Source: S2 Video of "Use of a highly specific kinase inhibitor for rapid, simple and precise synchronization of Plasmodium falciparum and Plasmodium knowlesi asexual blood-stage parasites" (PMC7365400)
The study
The authors grow Plasmodium parasites in human red blood cells and test inhibitors of the parasite's cGMP-dependent protein kinase (PKG), ML10 and the older Compound 2, as reversible blocks late in the blood-stage cycle.

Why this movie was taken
It is the Compound 2 counterpart of a similar movie made with ML10. Tightly synchronized P. falciparum 3D7 schizonts (late, multiplying stage inside red blood cells) were purified on Percoll, held in 1 µM Compound 2 for about 2 to 3 h, then spun down and resuspended in warm medium without compound. Time-lapse DIC (transmitted light), 100x oil objective, 37°C; no fluorescent marker. Single panel, labelled "C2". The printed clock reads "+15 min", apparently minutes to add for time since washout, and runs from 0 to about 9 min 35 s. The methods state 5 s intervals, but clock and frame count suggest about 1.2 s, so the interval is uncertain. Scale bar 20 µm.

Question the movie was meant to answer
What do the infected cells do after the inhibitor is removed, when, and how similar is the timing from cell to cell?

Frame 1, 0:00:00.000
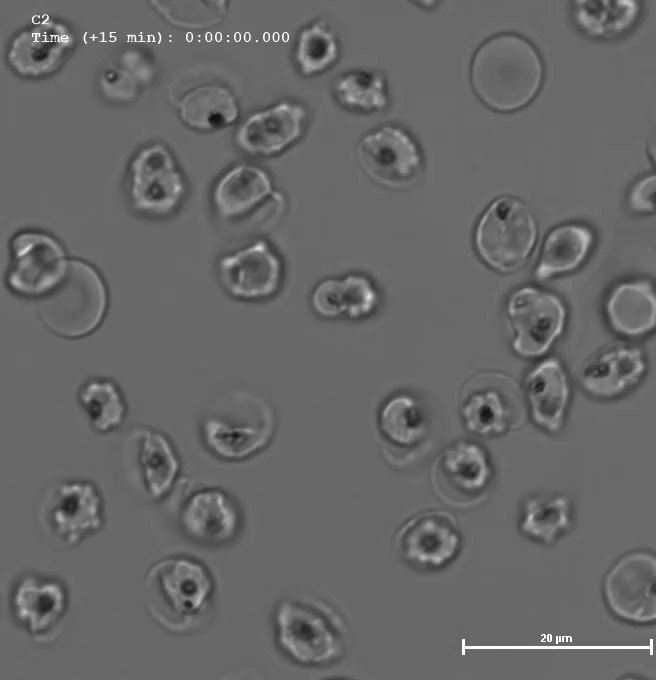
Late *P. falciparum* schizonts share this field with infected cells that look less advanced. In roughly half, about sixteen of thirty-odd, the parasite mass is scalloped, consistent with a packet of formed merozoites inside a parasitophorous vacuole, so two membranes, the vacuole's and the red cell's, must break before they can escape. The others are smoother, some with loose pigment grains, and may be less mature. The dark spot in most cells is haemozoin, the crystallised waste of haemoglobin digestion, while a few smooth, pigment-free discs are probably uninfected red cells.

From other work, cGMP-activated PKG triggers calcium release and discharge of the protease SUB1. The vacuole membrane then ruptures, and SERA6-dependent breakdown of the host cytoskeleton helps open the red cell [PMC8167364]. Compound 2 stops parasites before this step while they finish maturing, so washout tests whether they were waiting at a shared checkpoint and how closely together they egress.

By the clock offset, PKG has had about 15 minutes to recover. The schizonts are still intact around their pigment, and I see no clear burst of dispersed merozoites. Several masses sit inside a faint, pale host-cell outline; this may reflect haemoglobin depletion or early membrane changes, but one frame cannot show which. Signalling itself is invisible in DIC.

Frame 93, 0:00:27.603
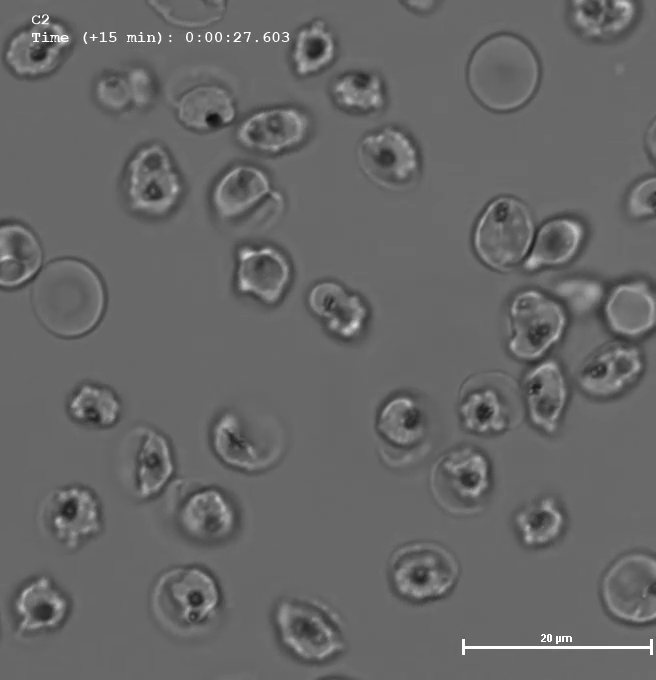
The schizonts are still holding their merozoites about 15.5 minutes after washout: I see no cell burst or scatter merozoites in these 28 seconds. Parasite masses stay compact around their haemozoin, and the cells that began with a pale surrounding outline still have it, with no measurable swelling or collapse. In these cells the scalloped mass sits off-centre within the outline, so the host envelope appears to persist even though its contents look pale. Whether the vacuole membrane inside is still whole cannot be judged.

What moves are whole cells. Several roll or drift, including the two-lobed cell near the centre, which turns and so shows its pigment and outline from a new angle. A blurred body also drifts in among the right-hand cluster, probably a cell settling from above rather than released parasites. If PKG has recovered, its downstream steps have not yet reached visible rupture in any cell here; continued waiting fits, but does not prove, a shared delay.

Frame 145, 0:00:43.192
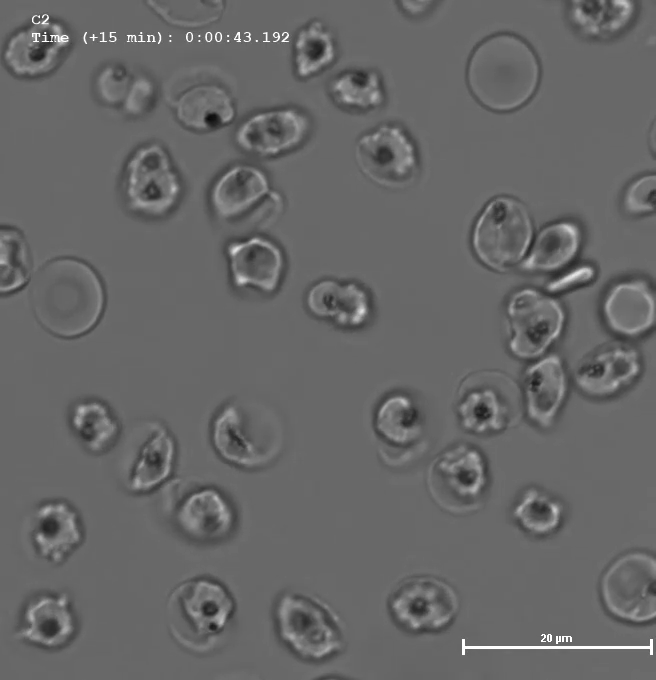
The schizonts are still waiting: at about 15.7 minutes after washout none has ruptured or released merozoites. Each parasite mass stays gathered around its haemozoin, and the pale host envelopes keep roughly their size. One lumpy schizont on the lower left loses its faint surrounding rim, but gradually, with its mass still compact, so rolling or a focus change is likelier than membrane breakdown.

The body drifting into the right-hand cluster comes into focus as a smooth bar about 5 µm long and under 2 µm thick. It shows no pigment and is too long for a single merozoite (1–2 µm), so it is probably a red cell turned edge-on, which supports the earlier reading of a settling cell.

Other cells only roll or shift. Because egress in other studies ends in an abrupt, seconds-long burst, this quiet does not mean PKG is still blocked: earlier steps, such as calcium release and SUB1 discharge, could be under way unseen.

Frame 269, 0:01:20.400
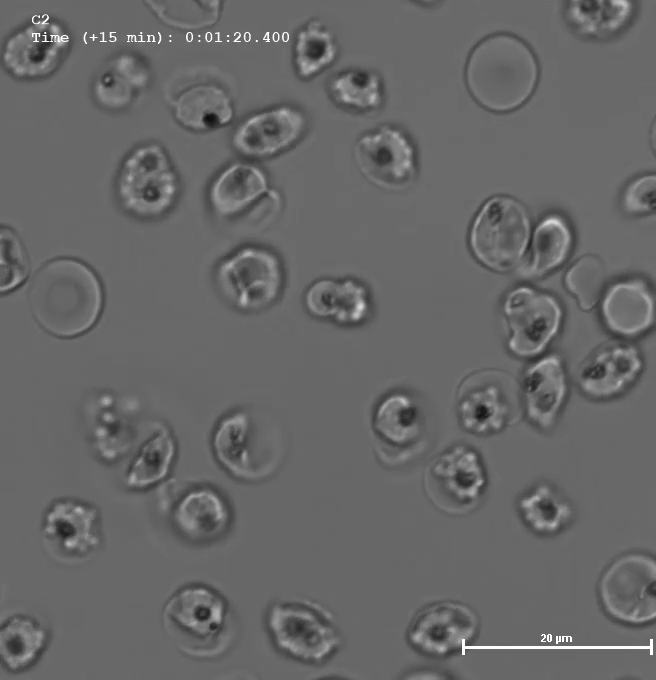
The first schizont egresses, about 16.2–16.3 minutes after washout. In this lower-left cell, which had no obvious pale envelope, the merozoites become more distinct over roughly half a minute as the mass turns grape-like around its haemozoin. Within the next six seconds it breaks apart: separate bodies about 1.5 µm across, merozoite-sized, now spread beyond the former margin, some out of focus, with a blurred dark remnant at the centre.

The slow loosening probably reflects loss of confinement as the vacuole membrane breaks down, and the sudden scatter fits red-cell membrane rupture, though neither membrane is resolved. PKG signalling has therefore probably recovered in this cell, but its neighbours remain intact, so release is not simultaneous.

Another lumpy lower-left schizont shows a pale rim beside an intact mass, consistent with rolling or focus. The supposed edge-on cell turns to reveal a thin, pigment-free sheet, probably a small or deformed red cell or ghost.

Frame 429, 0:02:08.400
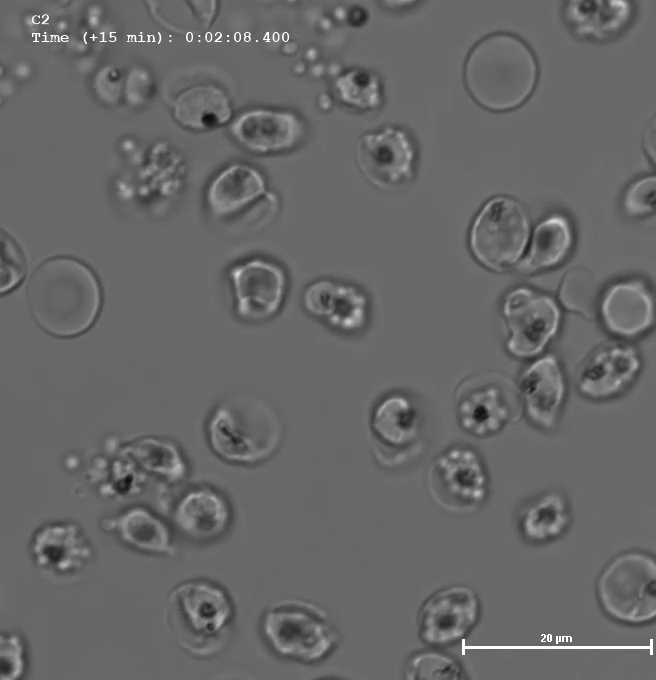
Egress now spreads through the culture: three more schizonts rupture about 16.5–16.8 minutes after washout, within half a minute of the first. All three pass through the same grape-like stage. The upper-left and upper-middle cells become a ring of distinct merozoites around their haemozoin, hold it for roughly ten seconds, then scatter within two or three. The third, on the left, loosens gradually, and its merozoites remain loosely clustered. In other work, a sudden loss of contrast with more distinct merozoites marks vacuole rupture, together with permeabilisation of the host membrane [PMC5500368], which probably explains this stage. The abrupt scatter fits stored tension in the red-cell membrane, known to help expel merozoites; patchier membrane opening or adhesion could explain the slower dispersal.

The upper-middle burst leaves a dark round body about 2 µm across, probably the residual body that keeps haemozoin out of the merozoites. A similar pigment remnant stays with the first burst. Some merozoites lie against neighbouring cells, but I see no invasion.

This clustering supports a shared PKG checkpoint, yet most infected cells remain intact, including scalloped ones in pale envelopes. That envelope therefore does not mark imminent rupture. A smooth oval cell settles beside the first burst; it is not a product of egress.

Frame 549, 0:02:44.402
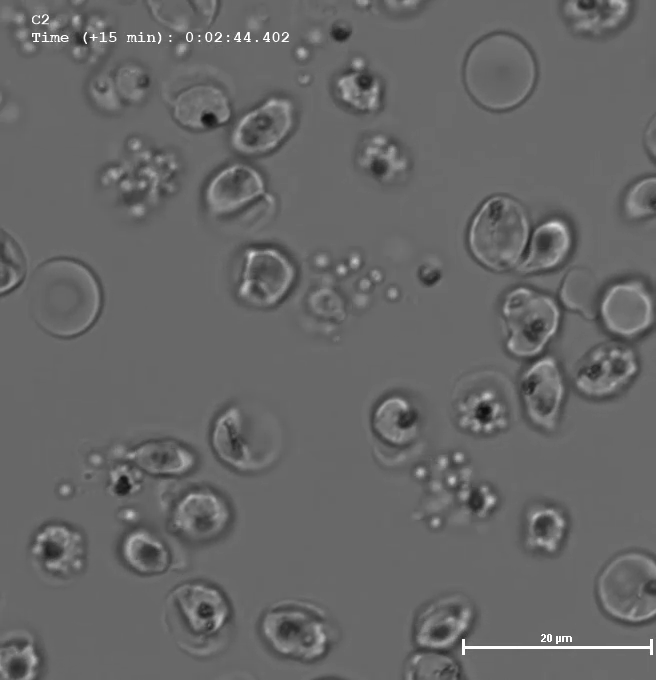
Egress continues, with two more clear bursts bringing the visible total to six, spread over about 1.5 minutes. The two-lobed central cell ruptures about 17.4 minutes after washout. Its scalloped lobe turns grape-like, holds for about 13 seconds, then scatters merozoites within seconds, and its pigment-bearing residual body ends up about 9 µm away. The smooth lobe stays behind and releases no merozoites. That lobe contains its own pigment, so this was probably a doubly infected cell whose second parasite was less mature. Over the next 15 seconds its crisp outline and pigment fade to a pale ring about 4 µm across; the shared host cell has probably opened around it, though defocus could contribute. If so, restoring PKG activity and opening the host were not enough to make the laggard release merozoites.

The second burst, about 17.7 minutes after washout in the lower-right group, comes from a cell that had a pale envelope. Its merozoites are already distinct, its rim fades first, the bunch holds for several seconds, then it scatters. A similar cell at upper centre loses its rim within about four seconds, yet its merozoites remain clustered for over half a minute, perhaps because its host membrane has collapsed or opened only partly; rolling is also possible. Enveloped cells can therefore reach egress, although the envelope alone does not time it. Many infected cells still wait.

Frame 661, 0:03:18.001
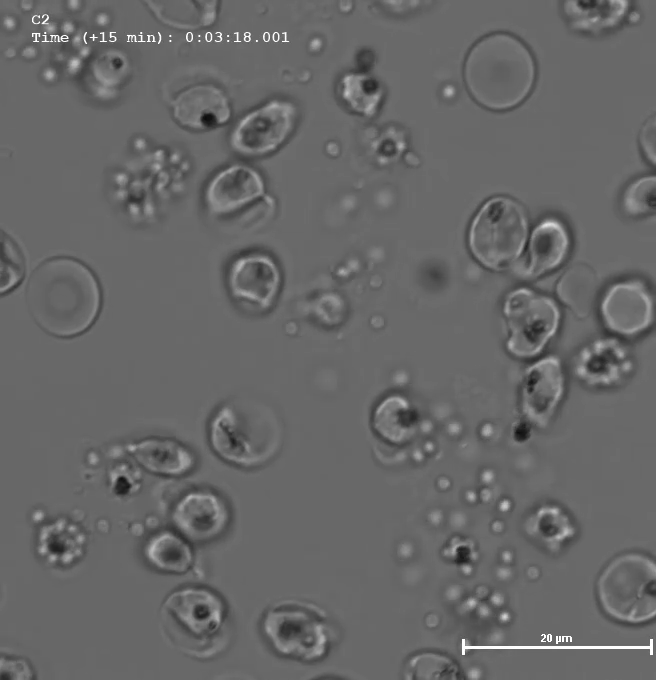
Egress continues: three more schizonts release merozoites about 17.9–18.2 minutes after washout, bringing the visible total to nine in roughly two minutes. The enveloped cell near the lower-right group shows the order best. Its merozoites are already distinct around the haemozoin inside a dimming host rim. The last of the rim fades over about seven seconds, the bunch holds for a few more, then one merozoite leaves and the rest scatter within two seconds, with the pigmented residual body left against a neighbour. This repeats the earlier enveloped burst, so rim loss probably reports host-membrane permeabilisation or collapse before rupture.

The upper-centre cell that lost its rim earlier now sheds its merozoites too, making rolling a less likely explanation. Its release came roughly 40 seconds after the rim vanished, so the gap between that change and opening varies from cell to cell. A bottom-edge schizont, also with a rim, goes from compact to grape-like to scattered in about 15–20 seconds.

A right-hand schizont is turning grape-like, as is the one at far left; both remain bunched and may be next. Smoother infected cells nearby stay unchanged, so parasite maturity probably contributes to the spread in timing. Some merozoites lie near other cells, but I see no invasion.

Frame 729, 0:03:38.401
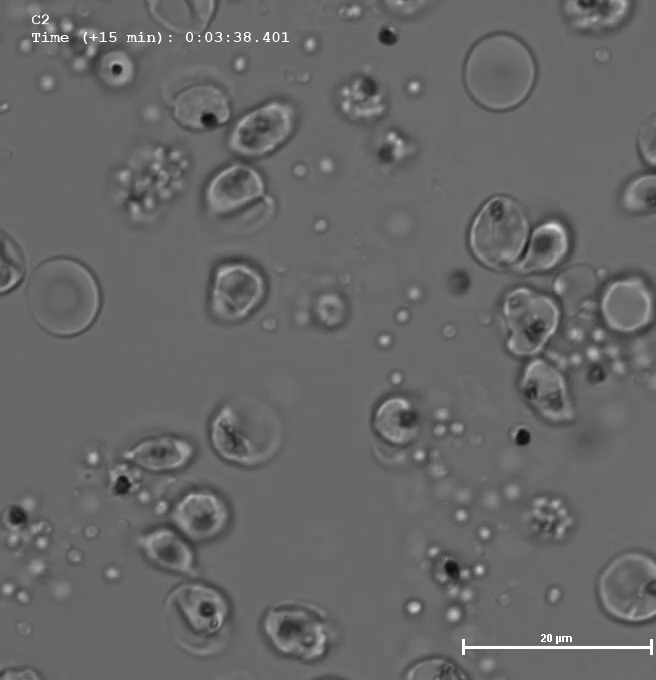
The two schizonts that had turned grape-like both egress about 18.3–18.4 minutes after washout, bringing the visible total to eleven. The right-hand cell scatters within about four seconds, and the far-left one spreads over about seven. The far-left cell's pigmented residual body ends up roughly 5 µm away, whereas the right-hand one stays near its origin, so the recoil differs between cells.

Two more enter the same preparatory state: the upper-middle schizont, then the lower-right one, each change within about four seconds from a lumpy, sharply edged mass to separate merozoites without a clear rim. This abrupt switch probably reflects vacuole breakdown and host-membrane permeabilisation after PKG-dependent protease release, but neither can be separated in DIC. Both remain bunched.

The left-hand cluster released earlier still has not dispersed, which favours adhesion or residual membrane holding merozoites together. Several schizonts, including enveloped ones, still wait. Merozoites near the right-hand cells show no clear invasion.

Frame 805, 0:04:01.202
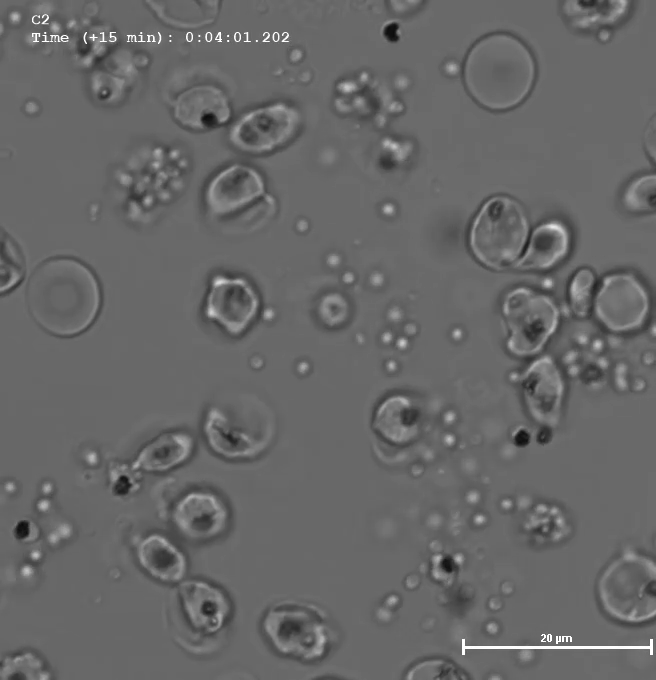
Egress slows to one clear new release, bringing the visible total to twelve. The upper-middle schizont, already grape-like, loosens about 18.7–18.8 minutes after washout, and its merozoites spread over some eight seconds into a loose cluster around the residual body. The lower-right schizont, which switched at nearly the same time, stays tightly bunched for over 20 seconds. The final opening step therefore varies even among cells that look equally prepared; residual host membrane or incomplete cytoskeletal breakdown probably holds its merozoites.

A left-central infected cell turns from rounded to angular, with pointed corners, within about seven seconds. It showed the same corners in the first minute and lost them again, so a cell with fixed folds or projections is probably rolling; this is not a sign of approaching rupture.

Several smoother infected cells, some enveloped, remain unopened. Free merozoites disperse, and a second, out-of-focus dark body settles beside a residual body, probably pigment remnant from another burst. The smooth disc among the right-hand merozoites becomes more angular, possibly through contact or shape instability, but I see no entry.

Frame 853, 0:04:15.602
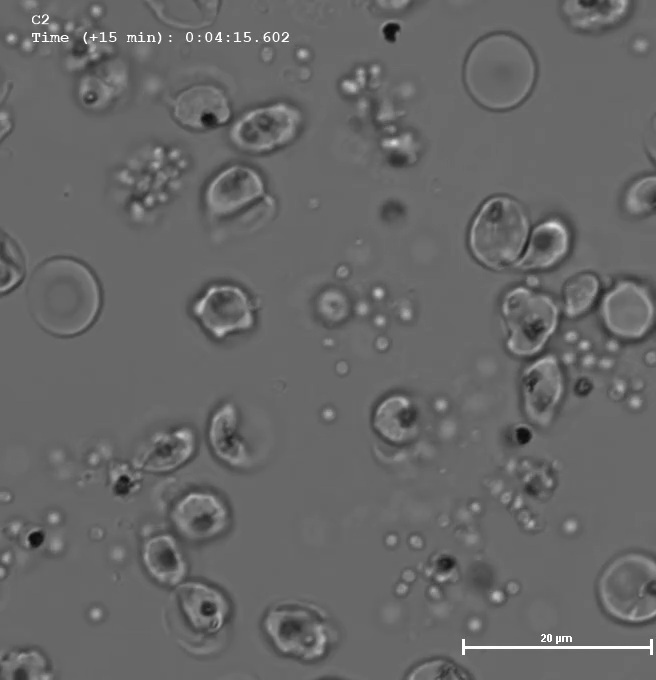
The lower-right schizont finally opens about 19.1 minutes after washout, bringing the visible total to thirteen. Its merozoites had been distinct but bunched for nearly 30 seconds; within about 2.5 seconds the bunch breaks up around its dark residual body. Release is incomplete: several merozoites leave as a trail on one side, while others still surround the residual body ten seconds later. Trailing suggests a narrow opening or sticky membrane remnants, though neither is resolved; flow could also align them. In other work, merozoites caught in partly ruptured membranes form similar clusters that disperse slowly [PMC5500368]. The step from vacuole loosening to final opening is probably what was slow in this cell.

The small oval cell that settled on the lower left looks coarser at its edge, but its dark centre is broad and diffuse rather than compact haemozoin. It may be a dented, crenating red cell rather than a schizont. The left-central cell shows its corners from a new angle as it rolls. One enveloped parasite now looks crescent-shaped, probably because its cell rolled.

Other smoother infected cells do not open. Merozoites near red cells keep shifting without visible entry.

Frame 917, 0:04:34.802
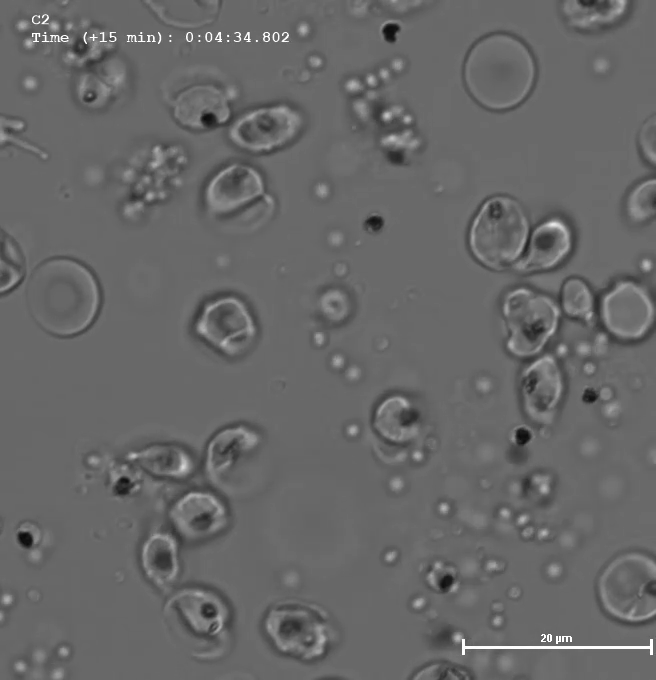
Egress adds one burst: a schizont partly cut off by the lower-left corner opens about 19.4 minutes after washout, bringing the visible total to fourteen. Its lumpy mass and haemozoin are intact just before; about a second later the mass is gone and merozoites appear where it lay and spread inward. The part in view shows no long grape-like stage, so in this cell preparation and opening either followed closely or began out of sight.

The trailing merozoites from the lower-right schizont separate, while a few stay with its remnant. This prolonged escape still fits incomplete opening or adhesion. The left-hand cluster also remains together.

Several left-side cells change within about four seconds, suggesting rolling or local flow. The small oval cell becomes smoother and tapered without bursting, and the left-central cell reveals a pale pocket beside its mass, both consistent with turning. The crescent-shaped parasite also shows its envelope again.

The unopened infected cells are now mostly smooth ones, so many are probably less mature. The small smooth cell on the right reorients near merozoites, but I see no invasion.

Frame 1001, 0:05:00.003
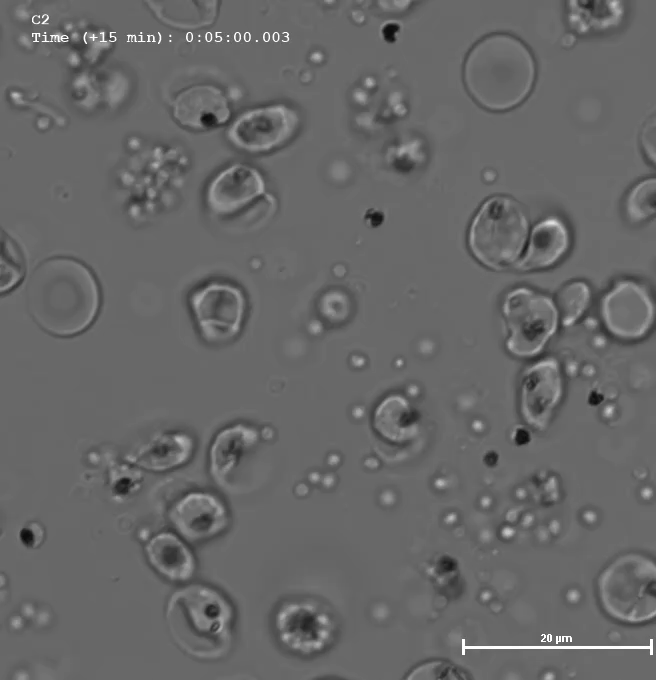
Two more schizonts enter the last step before egress, while the total stays at fourteen about 20 minutes after washout. The bottom-centre cell keeps a lumpy, angular edge until about 19.8 minutes, then within several seconds becomes a rounder bunch of distinct merozoites around its haemozoin and stays bunched. A schizont cut off at the upper-right edge makes the same change at about 19.8–19.9 minutes. In earlier cells this switch preceded scatter, so the vacuole has probably broken down in both while host membrane or cytoskeleton still holds the merozoites.

The other infected cells, mostly smooth and some enveloped, only roll. The tapered oval cell on the lower left becomes coarse again, so its texture depends on viewing angle.

The left-hand cluster loosens slightly, favouring slow detachment of adhering merozoites over permanent trapping. Dark bodies drifting into focus at lower right are probably residual bodies from other bursts. A beaded thread near the upper left may be vesiculating host membrane, but its origin is unseen. No invasion is visible.

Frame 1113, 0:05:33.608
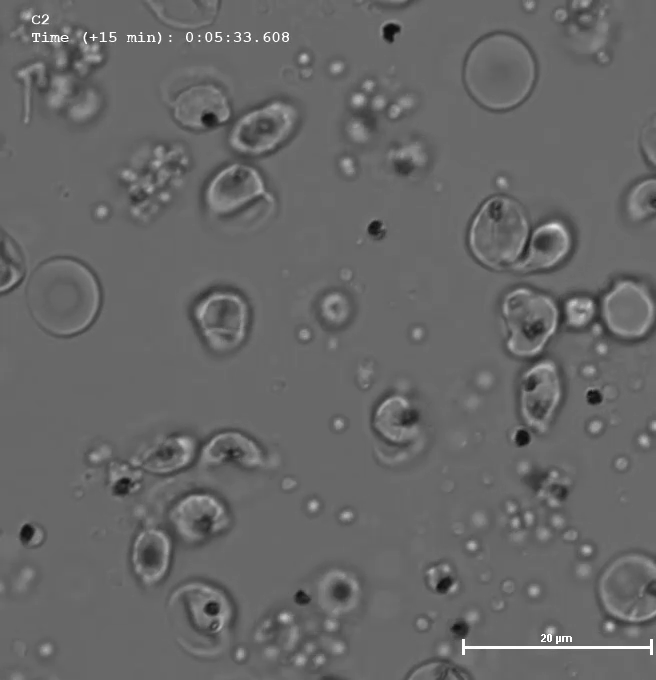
Two schizonts complete egress, bringing the total to sixteen. The upper-right one, only partly in view, opens first, about 20.1–20.2 minutes after washout: its bunched merozoites separate within about five seconds and gather loosely around a pale remnant. The bottom-centre schizont follows at about 20.4 minutes. Its distinct merozoites stay bunched for about half a minute; then its haemozoin slips out at one edge and, about a second later, the bunch scatters, leaving a loose group and a compact pigmented residual body. This repeats the lower-right cell's slow preparation and fast opening, so the last barrier, probably host membrane and cytoskeleton, yields abruptly after a variable delay. Early exit of the pigment suggests one local opening, but the membrane is not resolved. The round, dark-centred cell now beside it was already sinking into focus before the burst and is not a product of it.

The remaining infected cells, mostly smooth and some enveloped, only roll or stay unchanged. Visible egress now spans about four minutes.

The small smooth cell among the right-hand group alternates between a thin disc and a compact, lumpy profile; this reversibility favours turning or flexing over merozoite entry.

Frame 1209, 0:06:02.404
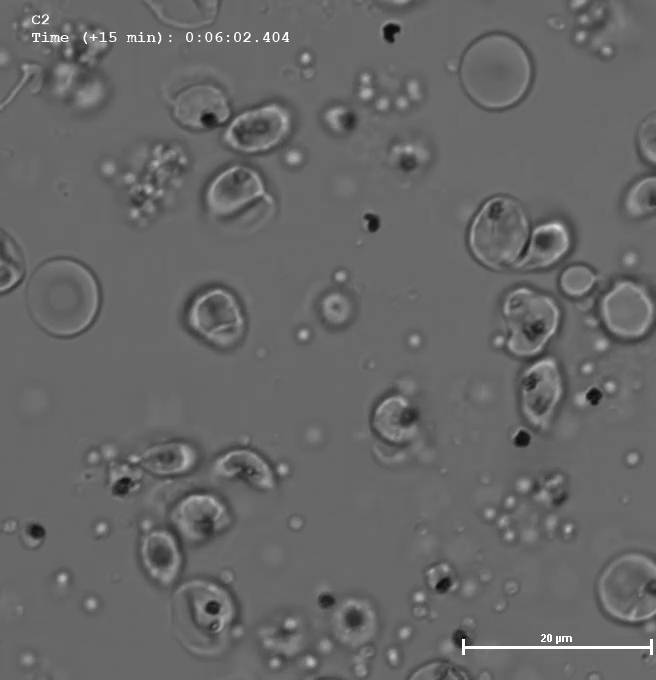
Egress pauses: between about 20.6 and 21.0 minutes after washout no cell in view clearly opens, so the total stays at sixteen. The remaining infected cells keep their parasites around their haemozoin, and none turns into the grape-like bunch that preceded earlier releases. With the first burst nearly five minutes back, the early wave looks largely spent. The holdouts are mostly smooth rather than scalloped, so they are probably less mature or slower to restart PKG signalling, though damaged, non-viable cells would look the same.

Released merozoites continue to separate. Those at the upper-right edge stay loosely gathered as their pale remnant fades, while the left-hand cluster still adheres. The lower-left enveloped cell shows a fuller host outline and the crescent-shaped one tilts away from its neighbour, both consistent with rolling.

The small cell among the right-hand group becomes a smooth disc about 3.5 µm wide by 20.8 minutes and stays so. It is pigment-free and much smaller than the other smooth cells, so it is probably a red-cell fragment or ghost; I see no merozoite inside.

